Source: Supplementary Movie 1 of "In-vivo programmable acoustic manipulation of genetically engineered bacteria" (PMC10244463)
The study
The authors engineer E. coli BL21 to make gas vesicles (GVs, gas-filled protein structures under a micron in size) in the cytoplasm, and test how these bacteria respond to ultrasound beams from a 3 MHz, 64-element (8 × 8) array whose beams are steered electronically.

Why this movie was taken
It collects the in vitro tests. Bacteria are stained with the membrane dye DiI and filmed from below by fluorescence microscopy; brighter, yellower areas are taken to mean more dye-labelled bacteria. The film is edited from several experiments. Settings include 500-µm silicone tubes, a T-shaped PDMS cavity 500 µm wide and an open Petri dish; beams include single focus, two foci and vortex. The opening compares uninduced control bacteria (probably left) with induced GV bacteria (probably right), with a long view above and three smaller views below. Some later views place a coloured 8 × 8 grid (probably the array drive pattern) and a simulated acoustic field (blue low, red high) beside the microscope image. Scale bar probably 100 µm in the tube views; other bars and the frame interval are not known.

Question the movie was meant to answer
Does ultrasound change where the bacteria are, does this depend on GVs, and how does their distribution relate to the applied beam?

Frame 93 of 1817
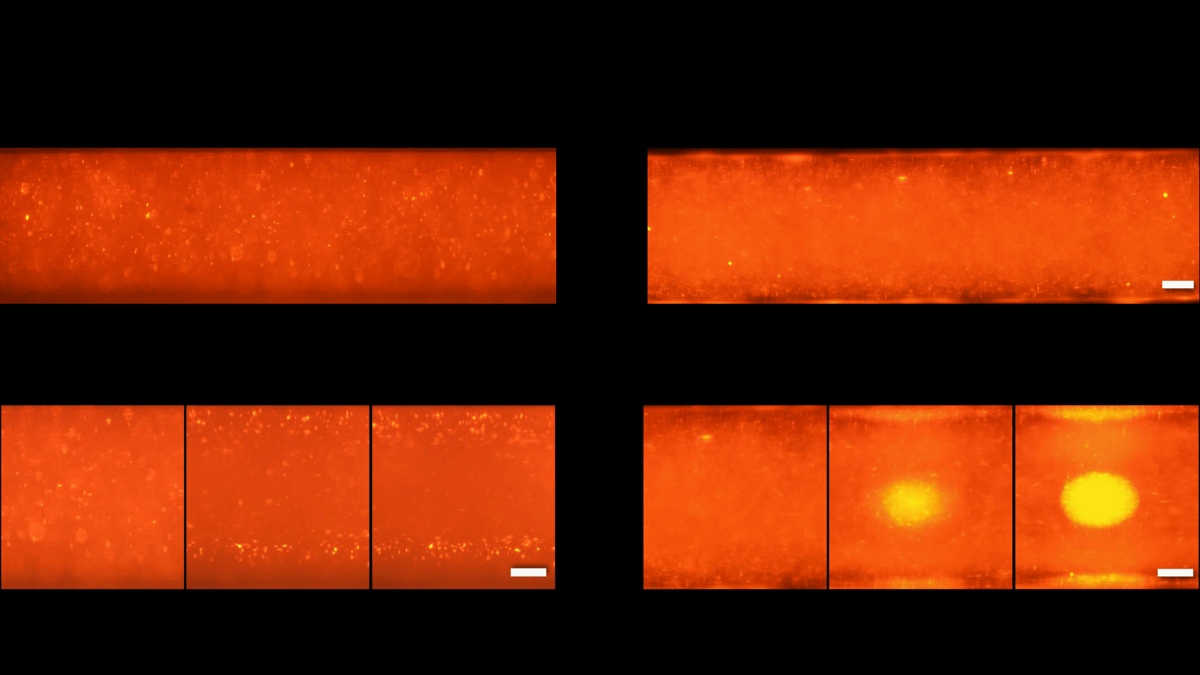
The system is a suspension of E. coli BL21 whose membranes carry DiI, held in tubes about 500 µm wide. Induced cells assemble gas vesicles, protein shells that exclude water but let gas through. From other work, this gas makes a cell lighter and far more compressible than the fluid, which reverses the sign of its acoustic contrast and pushes it toward high pressure; ordinary cells have weak positive contrast and should be pushed, if at all, toward low pressure (PMC9946353). The experiment asks whether this protein-made property lets a beam position living cells.

In both long views the bacteria are still spread along the tube, with no focal cluster, so this is probably before or just at ultrasound onset. The smaller views seem to preview successive states. GV bacteria go from dispersed to a loose central cluster, then a dense one roughly 200 µm across, with weaker accumulations at the walls about 250 µm away, near half the 3 MHz wavelength in water. Control bacteria never gather centrally: their bright specks, probably clumps, shift into two bands flanking the centre, while the diffuse signal from dispersed cells persists but dims slightly. The opposite positions fit opposite contrast, though fluid streaming could contribute.

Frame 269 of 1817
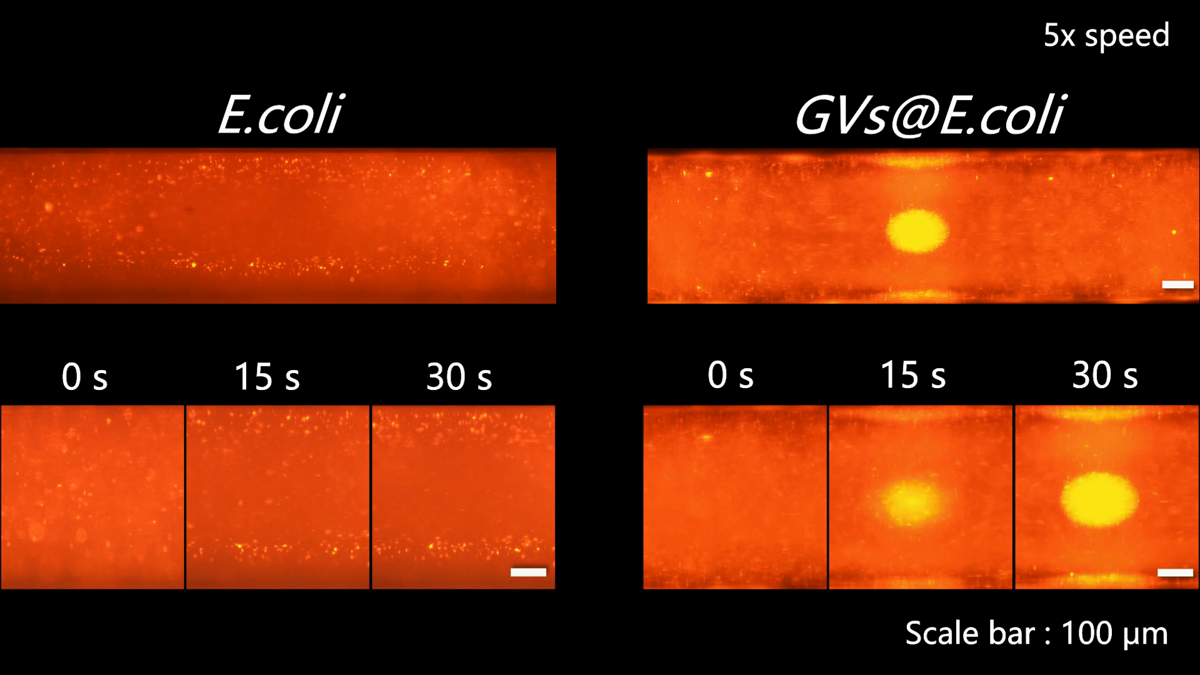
The GV-bearing bacteria are being pulled into an acoustic trap. The labels confirm which cells are induced, and the live view follows the 0, 15 and 30 s stills. A faint central haze of DiI-labelled cells thickens into a dense, sharp-edged ellipse roughly 200 by 145 µm, while the suspension just beside it dims and that at the tube ends does not. The cluster is therefore fed by its own neighbourhood. Weaker deposits at the walls on either side are still growing at the end; saturated signal hides further packing in the ellipse. Thirty seconds is far too short for division, so this is redistribution, and E. coli B strains are deficient in flagella (PMC7907004), making swimming an unlikely cause.

Radiation force on the compressible gas probably drives cells inward against viscous drag, and attraction between neighbouring gas-filled cells may tighten the cluster. Its persistence suggests many vesicles remain intact, since collapse would remove the gas.

Control clumps instead leave the middle and line up in two bands about 330 µm apart, staying scattered toward the tube ends. The diffuse control signal also dims, first in the middle and only later at the ends, so dispersed ordinary cells may be weakly pushed out too, though bleaching could contribute. Ultrasound probably moves both populations, but only GV cells gather centrally.

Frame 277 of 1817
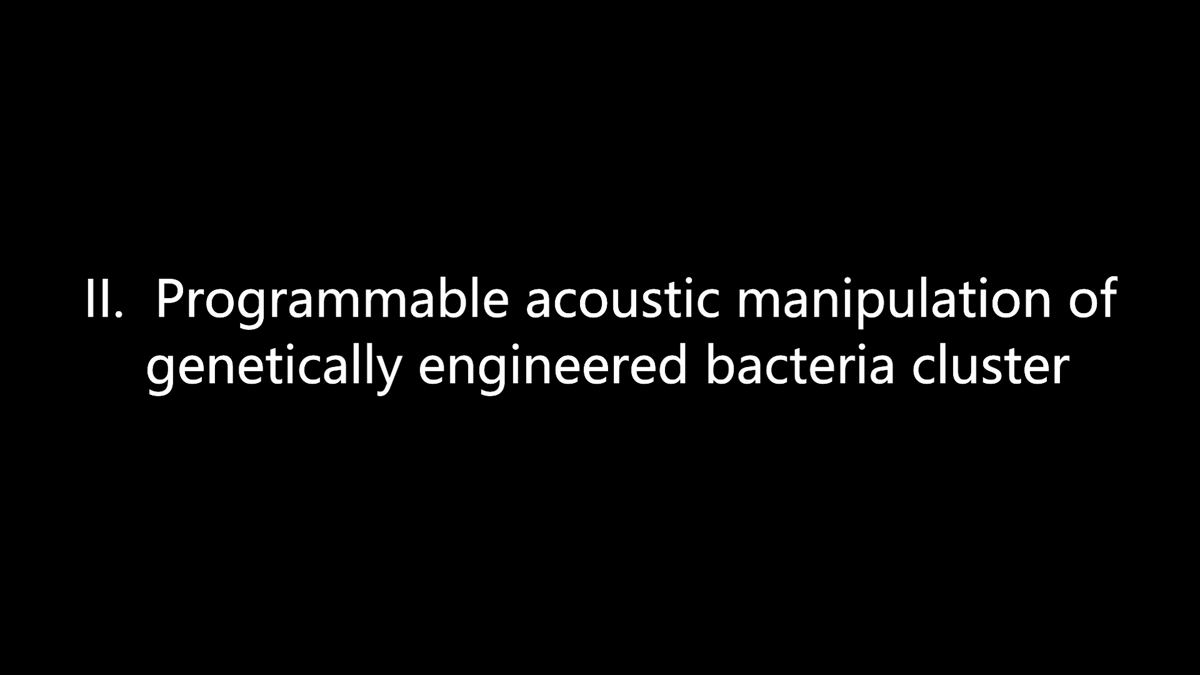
No bacteria are on view here: the film cuts from the finished trapping test to a title announcing programmable manipulation of the engineered cluster, so the cluster's disappearance is an edit and says nothing about cells dispersing or vesicles collapsing. At the last view the GV cells were still held as a compact ellipse, and the control clumps still lay in their flanking bands.

The question now shifts from whether GV cells gather to whether the gathered population follows a beam that changes. If radiation force on the gas inside the cells holds them, the cluster should move, split or reshape with the pressure pattern, lagging by the time viscous drag imposes. A cluster held mainly by cell-to-cell adhesion could keep its shape when the field changes, and one carried by streaming should follow the flow rather than the focus. The first section could not separate these possibilities, because its cluster stayed in one place.

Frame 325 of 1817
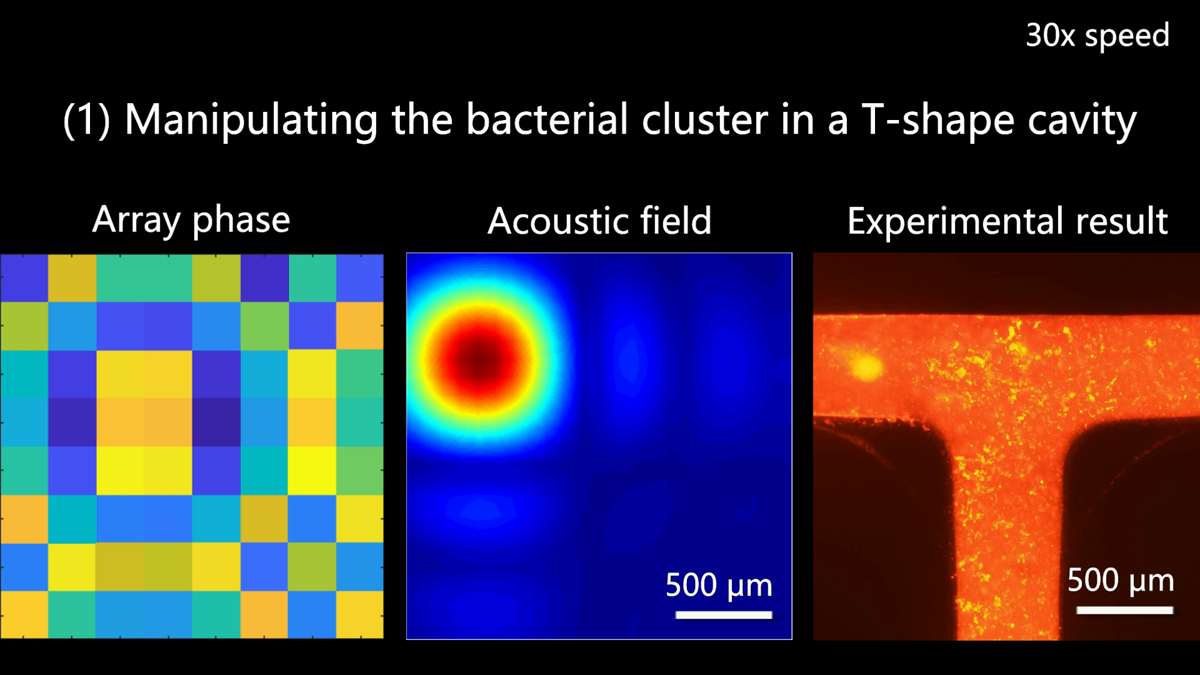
GV bacteria are now gathered at one place along an arm of a T-shaped channel, so the beam rather than the channel probably sets where they collect. The DiI-labelled cells form a compact patch about 170 µm across, roughly where the simulated single focus lies, though exact alignment between panels is uncertain. The patch is much narrower than the focal lobe, as expected if radiation force on gas-filled cells points inward and packs them toward the pressure peak.

Bright specks, probably small cell clumps, are sparse for a few hundred micrometres around the patch but abundant in the junction and stem, where the simulated field is weak. This suggests that nearby clumps were drawn in while distant ones remain largely uncollected, though uneven loading is possible. Its formation is not shown. The patch also sits midway between the arm's walls, so reflections could help centre it across the channel. Whether it follows a moved focus is still untested.

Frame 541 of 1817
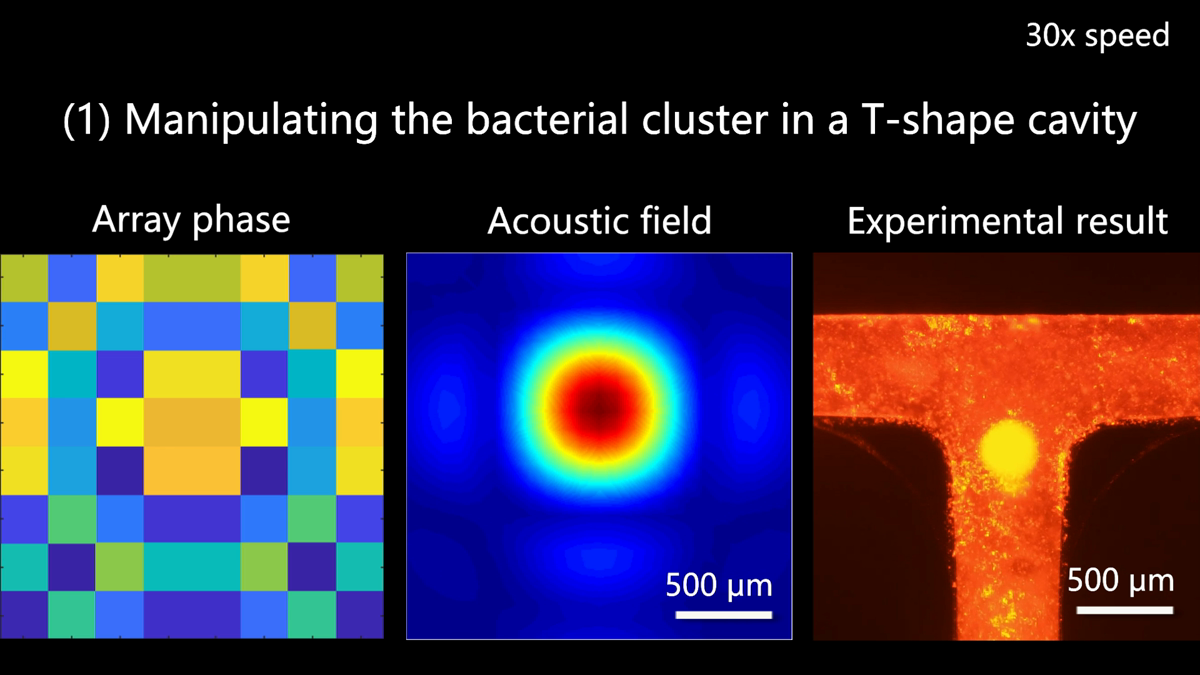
The cluster of GV bacteria now follows the moving beam. As the simulated focus steps across the top of the T, the cells travel from one arm past the junction into the other arm, return to the junction, go down into the stem and have just started back up. This is the expected result if each gas-filled cell is pushed up the pressure gradient and the trap drags the group against viscous resistance. The cells lie roughly 100–300 µm from the displayed peak, but on the way out, and again on the first return, they run ahead of it. A trapped cluster cannot lead its own trap, so the two panels differ in scale or timing and no drag lag can be read here. Turning a corner without splitting argues against the walls alone setting its position. Adhesion may hold cells together but cannot steer them. Streaming tied to the focus remains possible, though uniform flow is unlikely because clumps far down the stem stay behind.

The cluster also widens from about 170 to 300 µm while bright clumps disappear along its route. It probably sweeps up neighbours, since growth this fast, in roughly four minutes of real time, is implausible by division. Its continued response suggests enough vesicles remain intact.

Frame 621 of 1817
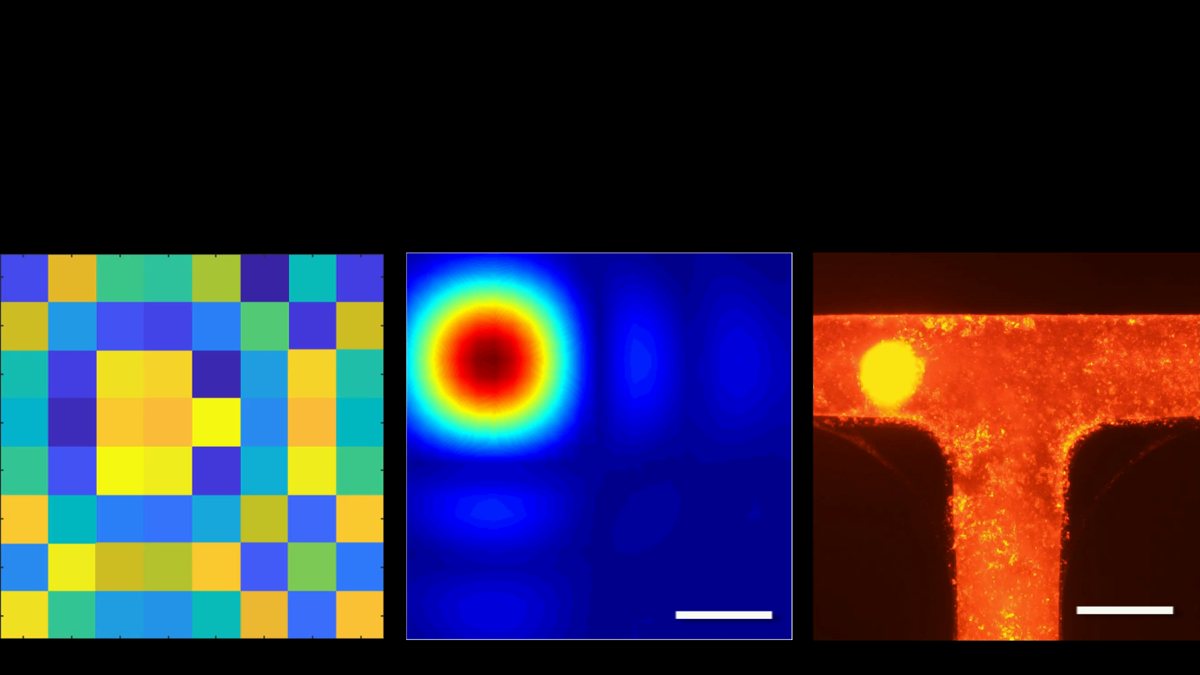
The GV cluster is steered back out of the stem, through the junction and into the first arm, so its path is reversible. The cells lie below the simulated focus while it climbs, then up to about 250 µm behind it as it turns into the arm, and close to within about 80 µm as it slows and stops. Viscous drag against the radiation force would make gas-filled cells trail in this way, and flow driven by the focus could trail too. However, the cells were already below the peak while descending the stem, and they led the displayed focus on the earlier outward run, so part or all of this gap is probably mismatched scale or timing between panels. The film does not give a reliable lag.

The cluster covers about 1 mm without visibly splitting and widens modestly, from a little over 300 to about 370 µm, probably by collecting neighbours. Clumps stay along the lower stem and the other arm, so capture remains local. Sustained steering suggests that many vesicles still hold gas, although vesicle integrity is not measured directly.

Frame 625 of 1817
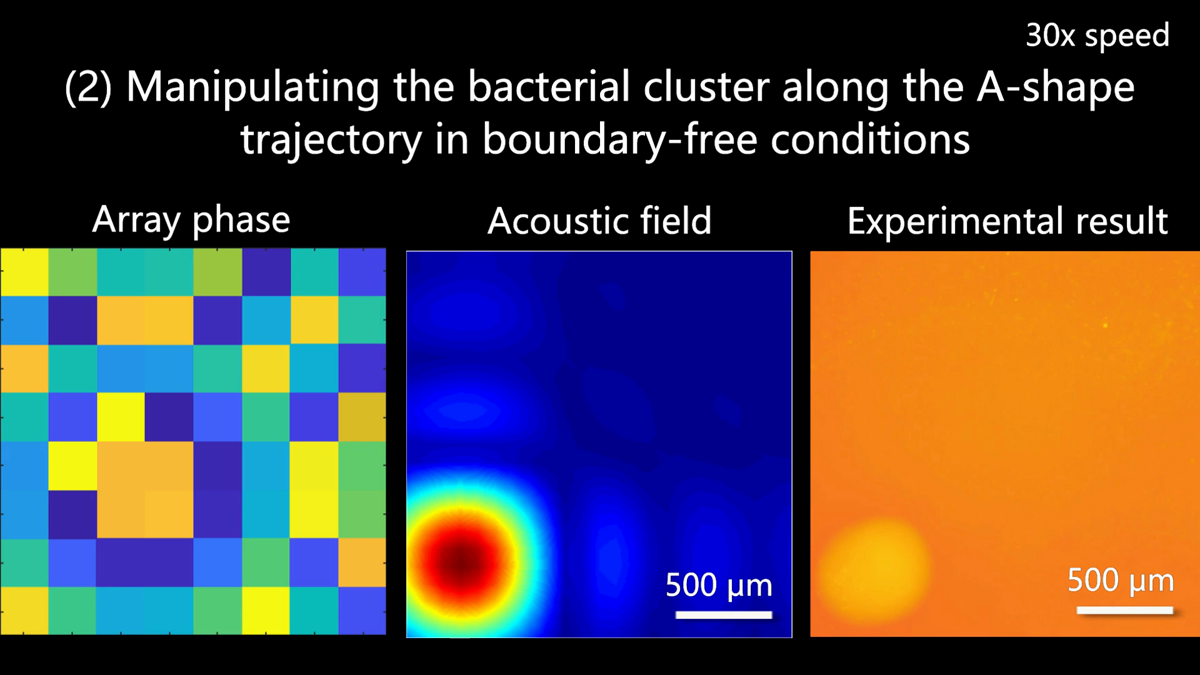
GV bacteria are now held as a cluster in open fluid with no side walls in view, so lateral confinement is not needed to keep them together. This is a new preparation: the film has cut from the T channel, and how the cluster formed is not shown. The DiI-labelled cells form a rounded patch about 550–600 µm across, centred within about 100 µm of the simulated focus. Without nearby walls to reflect sound or block flow sideways, radiation force toward the pressure peak is the likelier cause, though focus-driven streaming and reflections from the dish floor or liquid surface remain possible.

The patch is wider than in the channel and roughly fills the core of the focus. A larger supply of cells is probably responsible, since the surrounding suspension still glows strongly. Its soft edge could mean looser packing or simply cells out of focus.

The cluster has not yet been seen to travel. At the stated 30× speed, any lag behind the beam will be much longer in real time than it looks.

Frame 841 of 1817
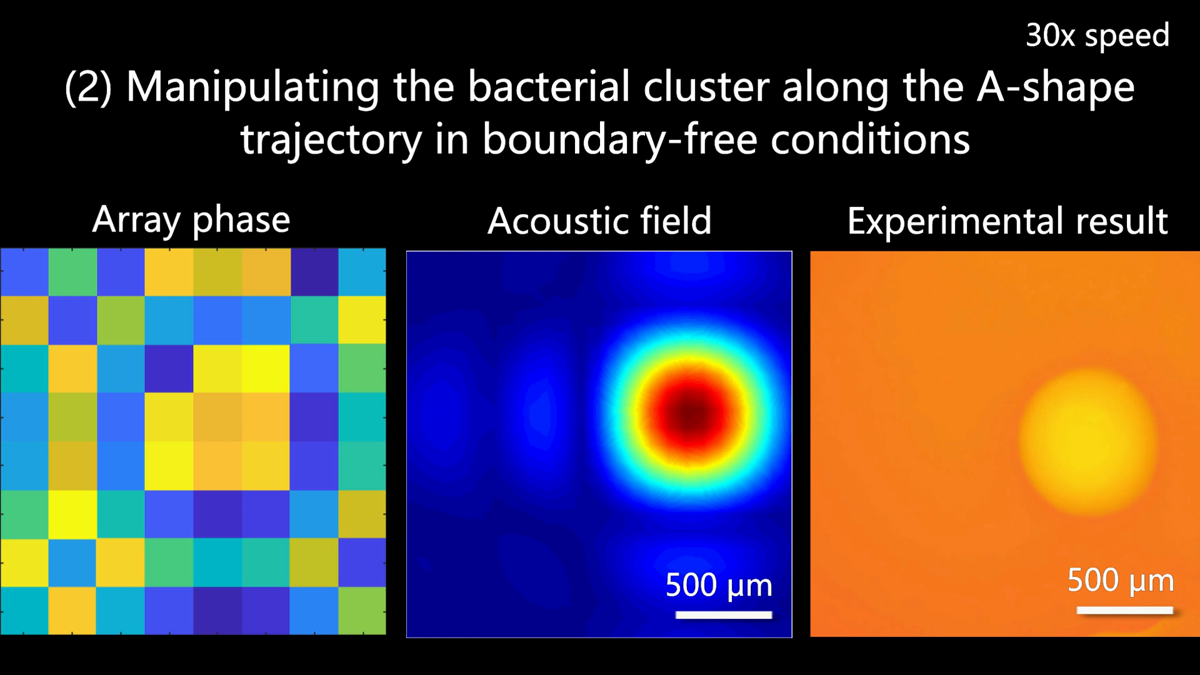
The GV bacteria travel as one cluster through open fluid, so side walls are not needed to steer them. The DiI-labelled cells climb one leg of the A, round its apex and start down the other, covering about 2 mm without visibly splitting or leaving a bright trail. This fits radiation force on the gas-filled cells pulling stragglers back toward the pressure peak, although streaming that moves with the focus is not excluded.

The cells stay below the simulated peak by roughly 50–200 µm, by an amount set by where they are on the path rather than by which way they are going. A panel scale difference of about a tenth explains this better than viscous lag; any true lag is too small to resolve here.

The cluster also widens by about a third and brightens during the climb, while the suspension around it looks slightly dimmer, then stays nearly constant in size from the apex onward. It probably collects cells along its route until local supply or trap capacity limits it; the interval is only about four minutes, too short for division to explain the growth. Just before the end, a faint band of cells appears at the field edge about 1 mm below the cluster, a possible second site of collection. The cluster's responsiveness suggests many vesicles still hold gas.

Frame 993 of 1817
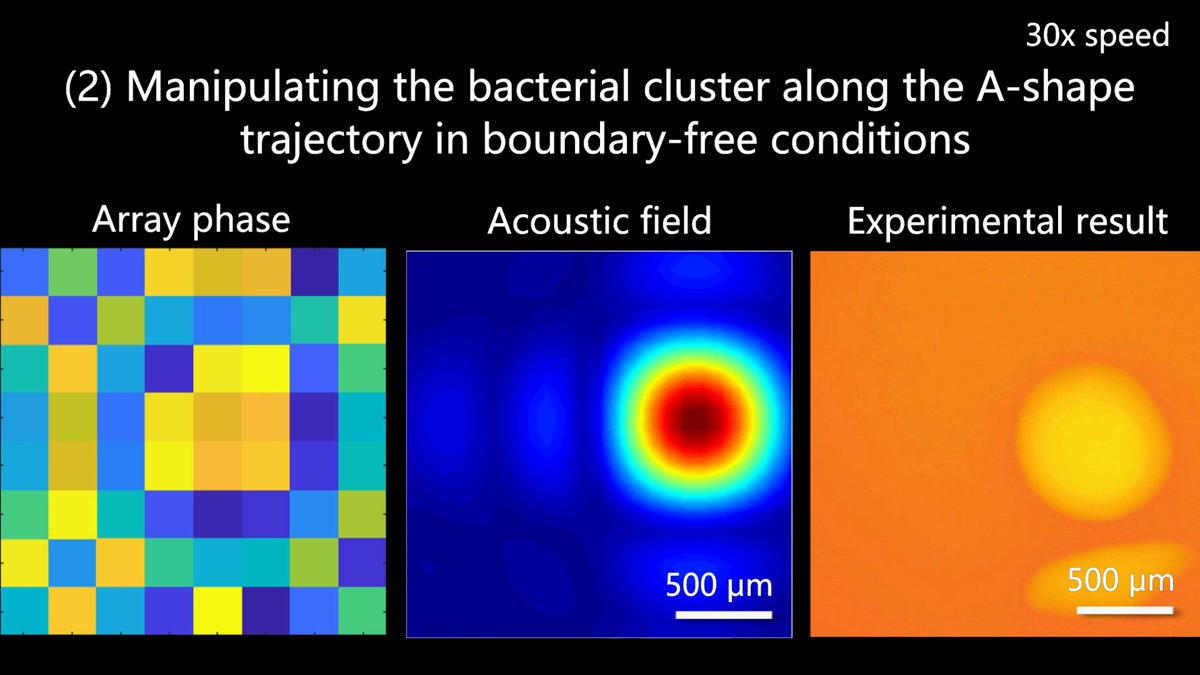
The GV bacteria run down the second leg of the A, partly leave the field at its foot, then retrace the leg, so steering is also reversible in open fluid. Over roughly 1.4 mm the visible cluster stays compact and ends about 10% wider, near 800 µm, probably by collecting more cells. It sits below the simulated peak by the same amount at the same place whether descending or climbing, which again favours panel scale or misalignment over viscous lag.

A second patch of DiI-labelled cells builds up about 700–750 µm below the cluster. It is already present but faint during the descent, is out of view at the foot, and returns moving upward with the cluster. At the same beam position it is then more than twice as bright above background and longer, about 700 µm. This suggests a secondary trap carried with the beam, probably the weak side lobe near that position, that gained cells from the suspension or from the cluster's margin while out of view. Streaming or reflected sound could contribute.

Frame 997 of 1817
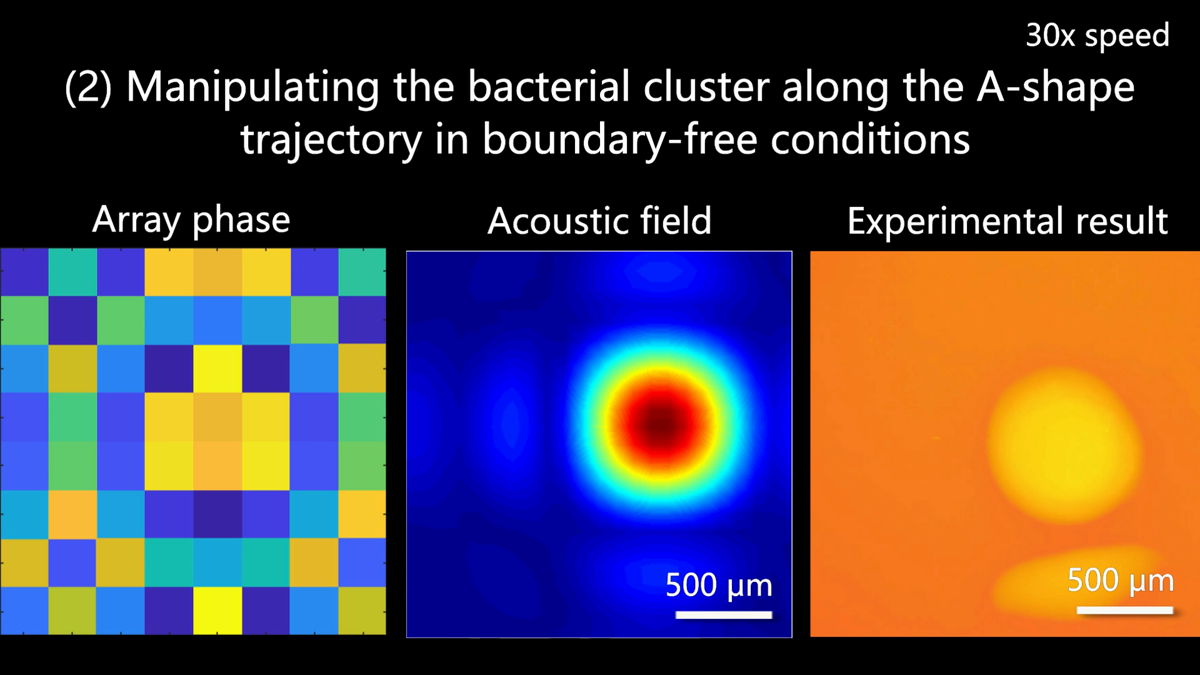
The GV bacteria have turned from the leg and are now being carried sideways, probably starting the crossbar of the A. The simulated focus is about 190 µm and the DiI-labelled cluster about 150 µm from where they were a moment earlier. That is several times their usual step before and after, in both panels at once, so part of the journey has probably been cut, and the roughly 40 µm shortfall matches the general scale difference between panels rather than showing viscous lag. The cluster stays rounded and about 800 µm wide, so radiation force probably re-centres the gas-filled cells faster than the shift can shear them apart. Their offset below the peak, about 110–120 µm, persists during sideways travel, again pointing to the panels.

The second patch has shifted sideways by a similar amount, keeping about 700 µm below the cluster. This strengthens the idea of a secondary trap moving with the beam. However, the simulated lobes above and to the side of the focus hold no comparable patch, so a side lobe alone does not explain it. Loading history, an uneven real field, streaming or reflected sound may decide which lobe retains cells.

